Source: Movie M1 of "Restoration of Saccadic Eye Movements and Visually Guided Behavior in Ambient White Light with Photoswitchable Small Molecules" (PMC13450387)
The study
The authors make light-switchable small molecules acting on mGlu6, a glutamate receptor of retinal ON bipolar cells, and test them in zebrafish larvae blinded by brief intense light and in blind mice. Eye movements of larvae are measured with an optokinetic assay.

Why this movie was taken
It shows an intact, non-blinded larva in that assay; no compound is mentioned for it. The larva is held in 6% methylcellulose at the centre of a conical carousel of alternating mirrors and windows, which turns at 11 rpm in the experiments and projects moving bright and dark stripes. White LED light and a camera are above. Single view, ordinary colour video, no fluorescent marker. Recordings are described as 1 min long; frame interval, larval age, scale, and when the carousel is turning in this clip are not stated.

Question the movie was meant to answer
What, if anything, do the eyes of a non-blinded larva do in this assay?

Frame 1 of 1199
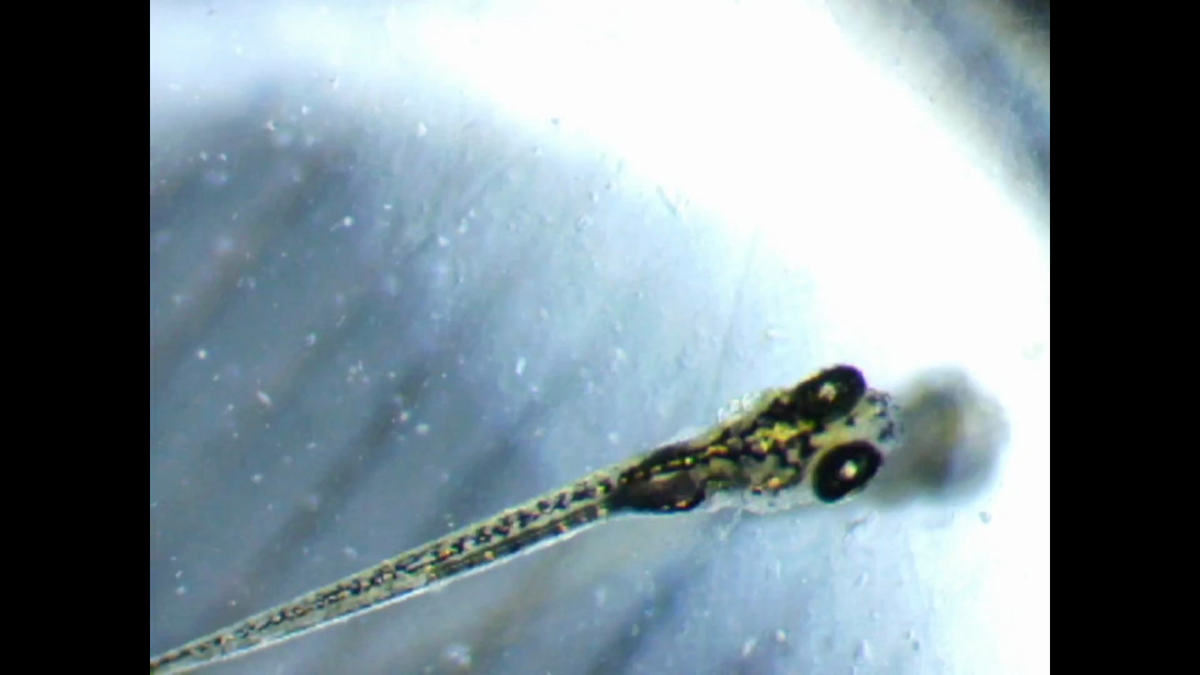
A zebrafish larva lies held in methylcellulose, which restrains swimming but leaves the eyes free to turn in their sockets. Both large eyes are visible from above, darkened by the melanin of the retinal pigment epithelium, and melanophores and other pigment cells run along the head and trunk.

In sighted larvae, photoreceptors release glutamate in darkness and less in light. ON bipolar cells sense that drop partly through mGlu6 and depolarise, while OFF bipolar cells respond to dimming. Ganglion cells then carry motion signals to the brain, where the pretectum drives the oculomotor and abducens neurons that command the eye muscles. Wide-field motion normally produces the optokinetic response, a slow rotation of both eyes with the stripes, broken by fast resets the other way. It steadies the image on the retina. This clip tests whether an intact larva does so, the reference for blinded animals.

For now, the trunk is straight, with no swimming bend. Both eyes are turned toward the larva's left, each by roughly 15 degrees from the body axis: the front of the right eye points toward the midline and that of the left outward. A similar turn of both eyes the same way fits a conjugate gaze position better than a body roll. One frame cannot show whether the eyes are moving, or whether the diffuse dark bands around the larva are the stripes.

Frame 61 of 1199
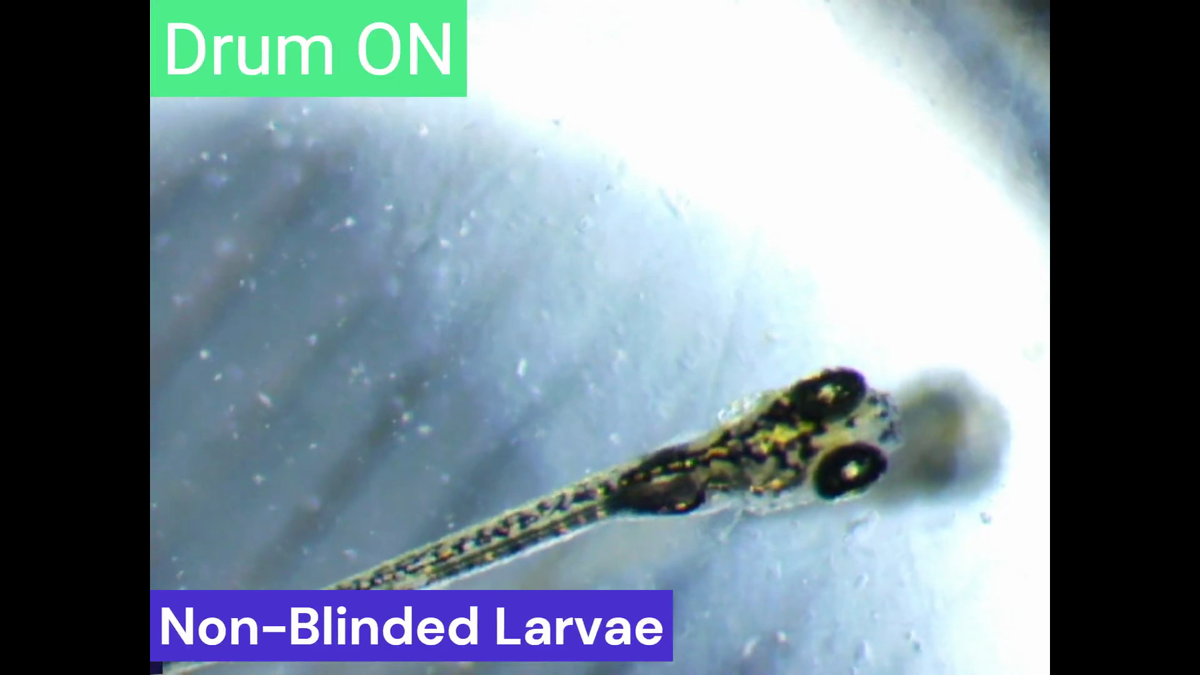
The intact larva turns both eyes in their sockets the same way, a conjugate gaze shift toward its right. The front of the right eye swings outward and that of the left inward by nearly equal amounts, about 9 to 10 degrees each, bringing both long axes closer to the body axis. Head and trunk keep their posture, so eye muscles, not swimming or rolling, probably move the eyes. Most likely the right lateral rectus, driven by abducens neurons, pulls together with the left medial rectus, driven by oculomotor neurons.

The shift is gradual, without a fast reset, as expected of an optokinetic slow phase. The caption now says the drum is on and confirms a non-blinded larva, but stripe direction is unreadable, so a spontaneous gaze drift remains possible. Repeated drift and reset would be stronger evidence. The dark bands stay put, so they are probably not the moving stripes.

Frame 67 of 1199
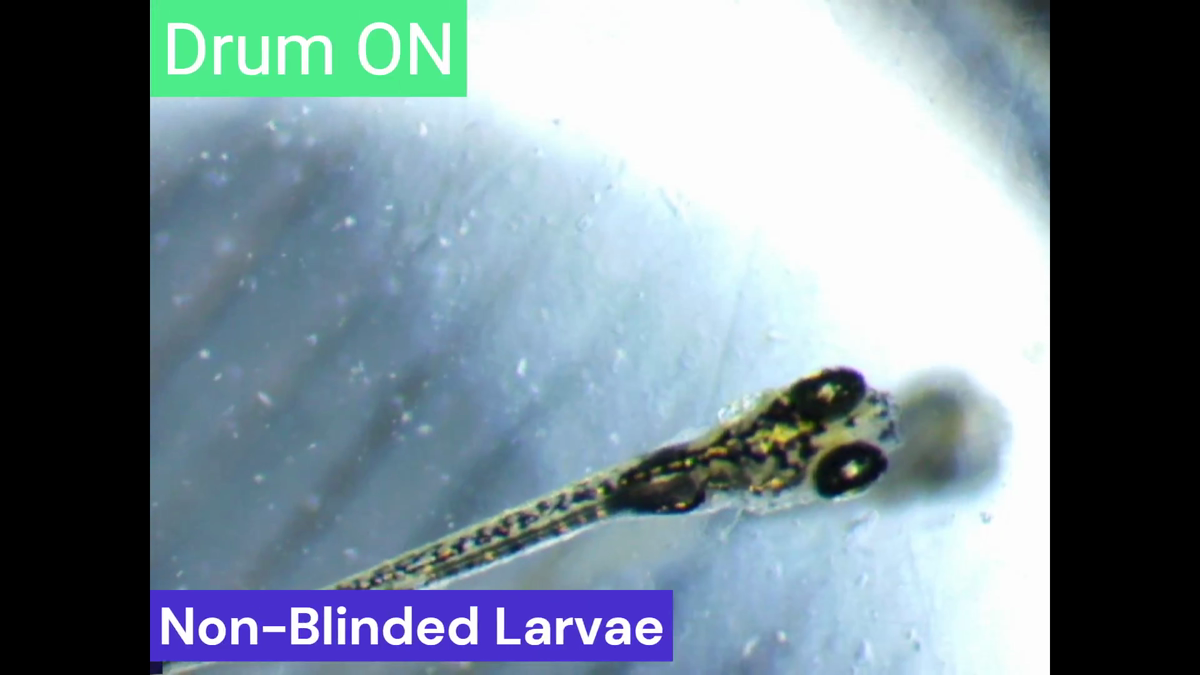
The intact larva probably continues the same slow rightward drift through this short interval. Both eyes turn only about 1 degree further, at the limit of what can be measured, but that is close to the pace of the preceding drift, and no reset occurs. Partway through, the larva and the particles around it shift together and return, so this is a jolt of the whole preparation rather than a swimming twitch or a saccade.

If the clip's 1199 frames span the stated minute, only about 0.3 s passed, and a drum at 11 rpm would turn roughly 20 degrees. Eyes matching the stripes would have rotated visibly, so they are probably tracking well below stripe speed. In other larval work, optokinetic gain falls at high stimulus speeds. Retinal motion signals are then too weak to bring the motor command up to stripe speed, and much of the image slip remains. So short an interval neither confirms nor excludes an optokinetic response.

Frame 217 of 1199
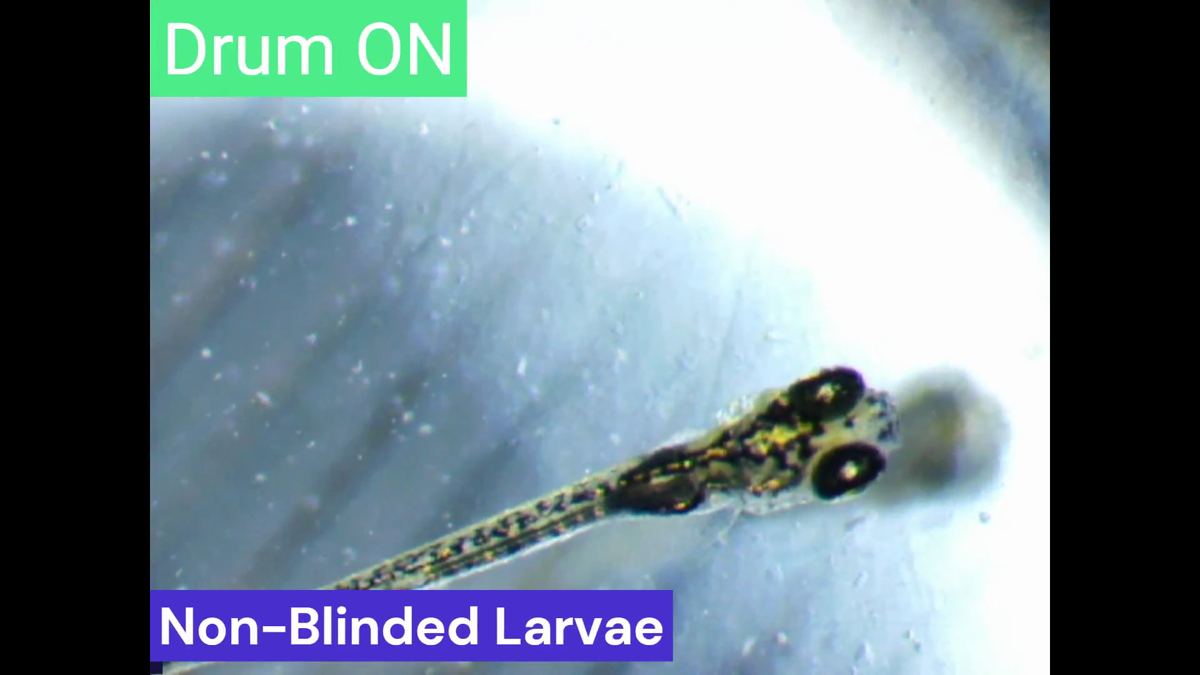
The intact larva now shows a slow-drift, fast-reset sequence, the signature expected of an optokinetic response. Both eyes turn steadily toward its right, the front of the right eye swinging outward by about 13 degrees and that of the left inward by about 21, without a pause and well past the body axis. They then jump back to its left by roughly 20 to 25 degrees within about eight frames. A new rightward turn of about 5 degrees follows, probably the next slow phase. Head and trunk keep their posture, so the eyes are rotating in their sockets.

Underneath, retinal motion signals relayed through the pretectum probably drive the slow phase, and hindbrain burst neurons probably fire the reset, recruiting the left lateral and right medial recti so that tracking can resume. In darkness, spontaneous larval drifts return the eyes toward centre (PMC5050213). Here the drift keeps its pace beyond centre, which argues for active drive.

The drift averages 3 to 4 degrees per second if the clip spans a minute, far below drum speed. Spontaneous drift is now less likely, though stripe direction remains unreadable and one full cycle is limited evidence.

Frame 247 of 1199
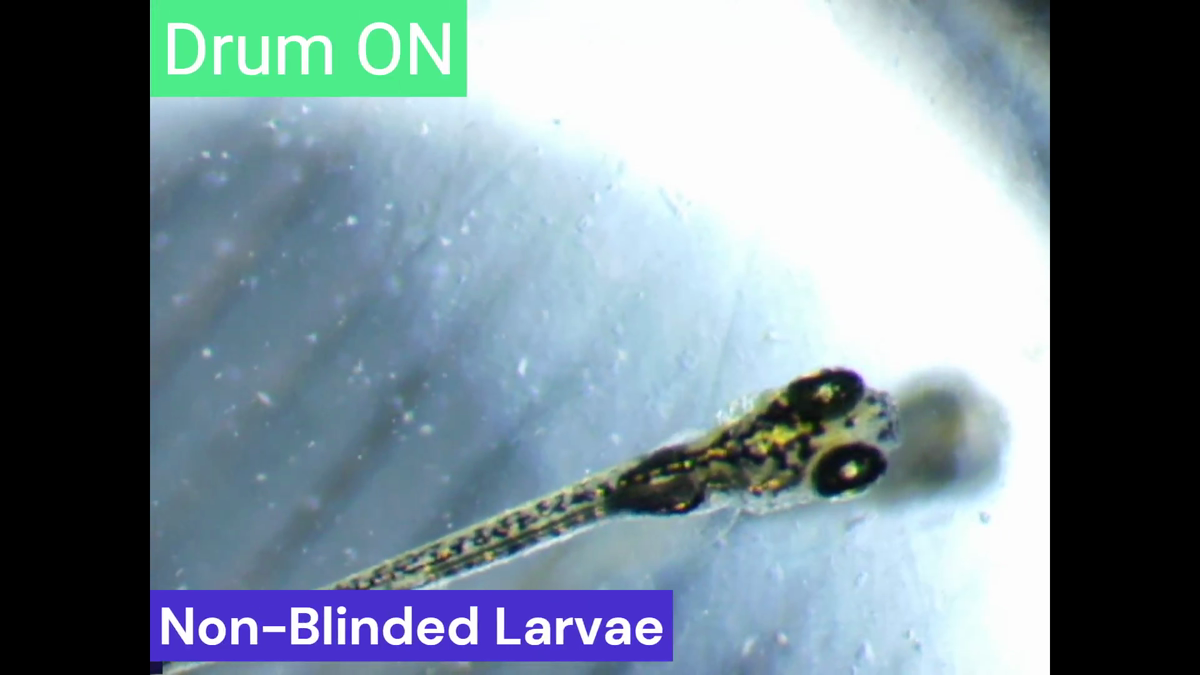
The intact larva continues turning both eyes smoothly toward its right, with no reset. The front of the right eye swings outward as that of the left turns inward, each by about 5 degrees, while head and trunk keep their posture. This supports reading the small turn after the jump as the start of a new slow phase: tracking has resumed in the same direction, as an optokinetic rhythm requires.

If the clip spans a minute, this took about 1.5 s, or 3 to 4 degrees per second, during which a drum at 11 rpm would turn roughly 100 degrees, so eye speed again appears far below drum speed.

If the stripes also move toward the larva's right, they sweep tail-to-nose past the left eye. In other larval work this direction drives tracking most strongly, so the left retina probably supplies much of the signal, with abducens and oculomotor neurons yoking the eyes together. Stripe direction is still unreadable, so this remains a guess.

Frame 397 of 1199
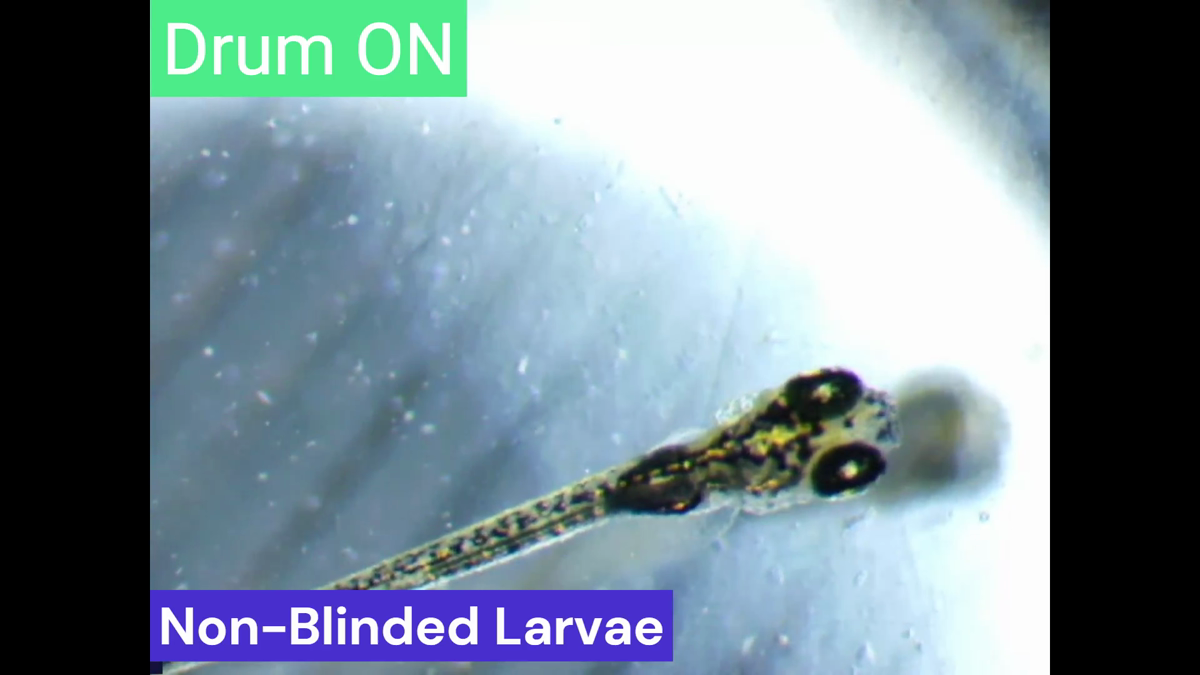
The intact larva completes a second drift-and-reset cycle, which makes an optokinetic response the most likely reading. Both eyes first turn a few degrees further toward its right, then jump to its left by about 17 degrees: the front of the right eye swings inward and that of the left outward. They then drift back rightward by roughly 15 to 18 degrees, the right eye nearly regaining its starting angle and the left going somewhat beyond. The head and trunk keep their posture, and the matching direction and resets argue against random wandering.

The reset probably reflects a burst in the left abducens pathway while right-side drive is inhibited. Motion signals from the retina then rebuild the rightward command. The return takes about 5.5 s if the clip spans a minute, near 3 degrees per second and again far below drum speed.

In other zebrafish work, fish with OFF ganglion cell responses but no ON-pathway signals failed to show this reflex (PMC3381117), so ON bipolar signalling through mGlu6 is probably important here, though this movie cannot separate the pathways.

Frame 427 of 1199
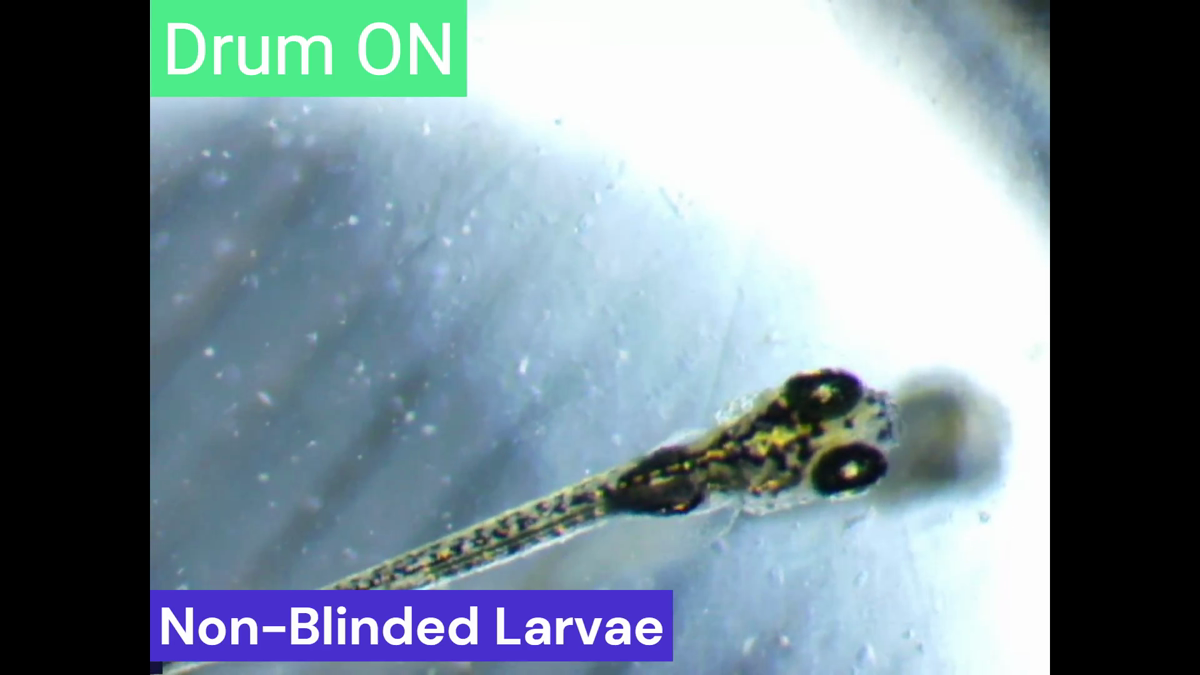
The intact larva continues its slow phase rather than holding its gaze. Both eyes turn further toward its right with no reset, the right eye's front moving outward by about 3 degrees and the left's inward by about 7, while the head and trunk keep their posture. The two eyes together move at the pace of the earlier slow phases.

Gaze already lay slightly to the right of the body axis and now moves further from it, by about 8 degrees in all. A relaxing eye muscle or a leaky hindbrain integrator would let the eyes slow as they approach centre, not carry them steadily beyond it. The right abducens and left medial rectus pathways are therefore probably still being driven by retinal motion signals.

If the clip spans a minute, the stripes swept roughly 100 degrees in these 1.5 s while the eyes covered about 5, so most image slip remains uncorrected. This continued drift fits the established rhythm but is not an independent test of its visual cause.

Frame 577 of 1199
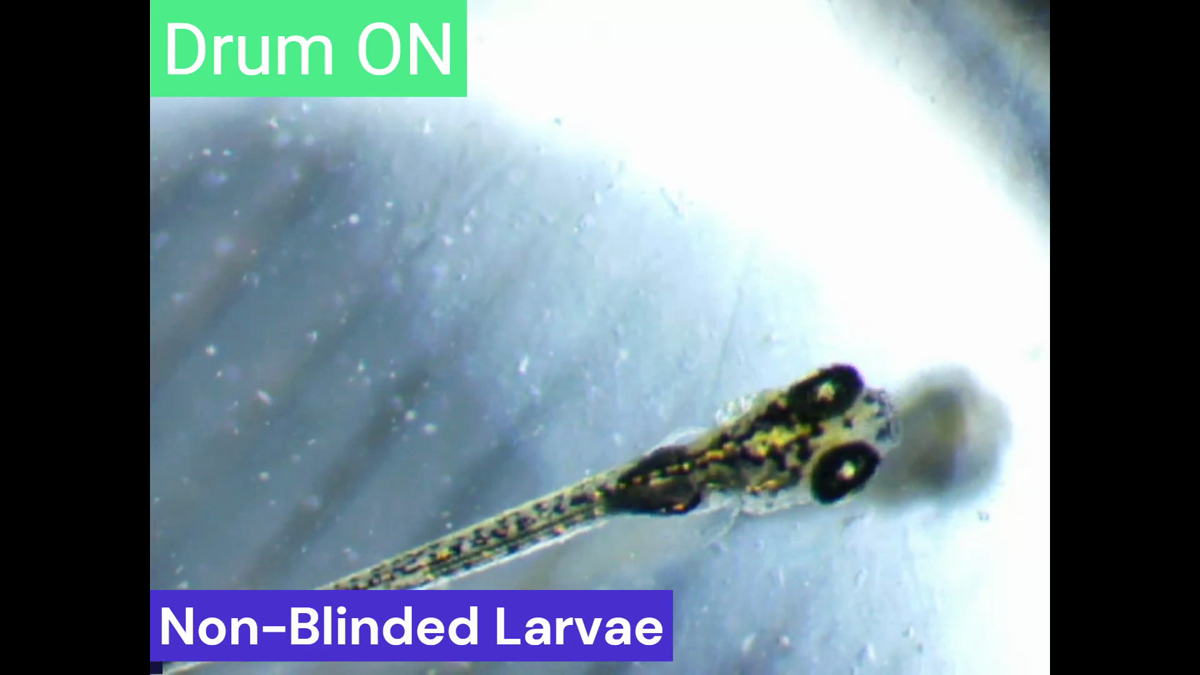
The intact larva makes two resets in this interval, with one complete slow phase between them. Both eyes first jump to its left by about 21 degrees, the right eye's front swinging inward and the left's outward. They then drift rightward by about 18 degrees at a nearly constant speed and jump left again by about 20, ending there. Head and trunk keep their posture.

The eyes turn back from a few degrees closer to centre the second time, and the cycle lasts about 123 frames against about 108 and 168 for the two before it. Neither a fixed gaze limit nor a fixed clock in the hindbrain burst circuit therefore accounts fully for reset timing.

In other work, spontaneous larval saccades largely alternate left and right, with only about a quarter repeating the previous direction (PMC8260785). Here the resets repeat leftward with rightward drift between them, strengthening the optokinetic reading. If the clip spans a minute, the eyes drift at 3 to 4 degrees per second, against about 66 for the drum. Retinal slip therefore probably remains large, so the reflex stabilises the image only weakly.

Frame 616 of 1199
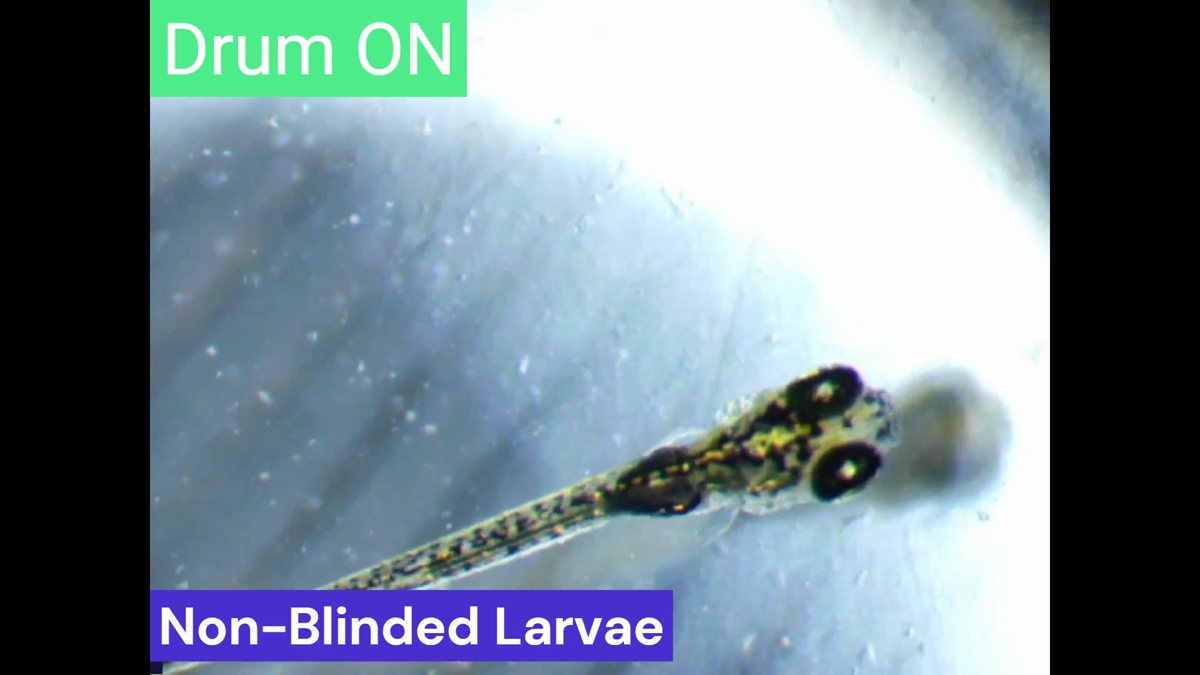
The intact larva starts another slow phase after the leftward reset, again turning its gaze toward its right. Both eyes share the movement about equally: the front of the right eye swings outward and that of the left inward by roughly 5 degrees each. No reset interrupts the drift, and the head and trunk keep their posture.

The resumed drift suggests that retinal motion signals through the pretectum still favour rightward rotation after each reset. The hindbrain burst probably only repositions the eyes, after which the right abducens pathway regains control. Here gaze is still left of centre, so elastic recoil or a leaky integrator could help, but in the earlier cycles the drift went on past centre, which argues for sustained drive.

If the clip spans a minute, this took about 2 s, while the drum would turn about 130 degrees, so tracking remains weak. The equal share of the two eyes fits a yoked command and does not show which retina supplies the signal.

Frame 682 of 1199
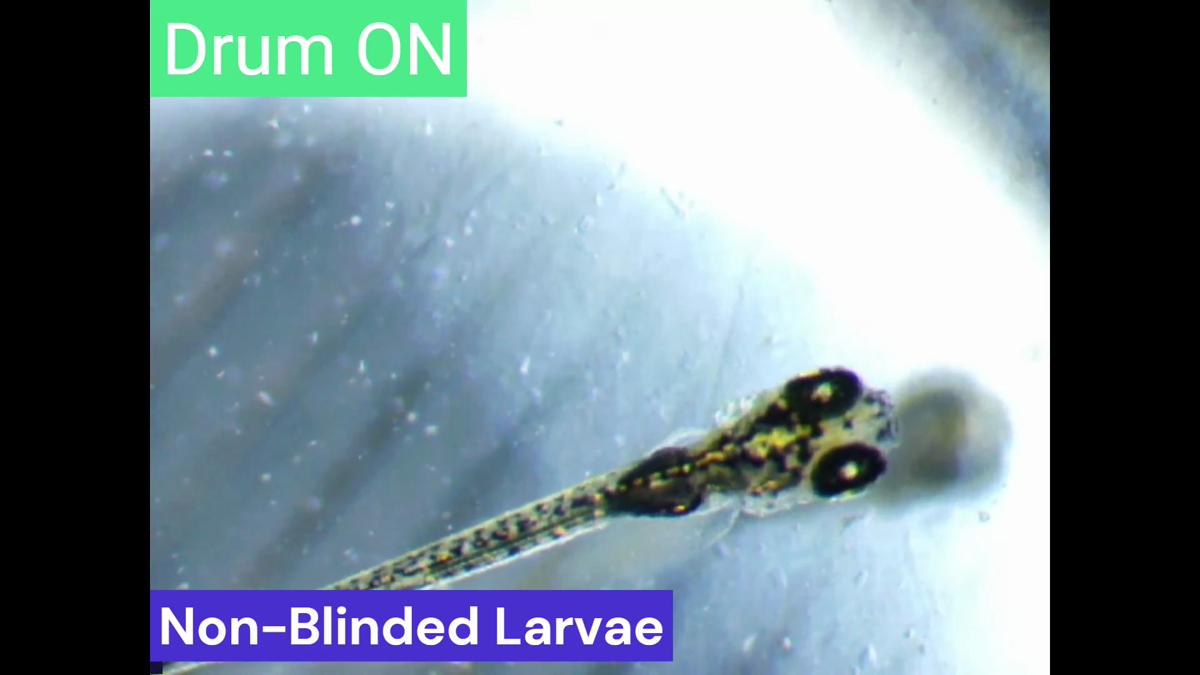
The intact larva carries the same slow phase further: both eyes turn smoothly toward its right, with no reset, while the head and trunk keep their posture. The front of the right eye swings outward by about 10 degrees and that of the left inward by about 12.

Gaze starts about 10 degrees to the left and ends close to the body axis, so elastic recoil toward centre could contribute here. The combined turn of the two eyes does not slow as it nears centre, however, as a relaxing muscle or a leaky integrator would. The right abducens and left medial rectus pathways are therefore probably still being driven actively by retinal motion signals.

If the clip spans a minute, this took about 3.3 s, while the drum would turn about 220 degrees. The eyes thus cover only about a twentieth of stripe motion, leaving large retinal slip.

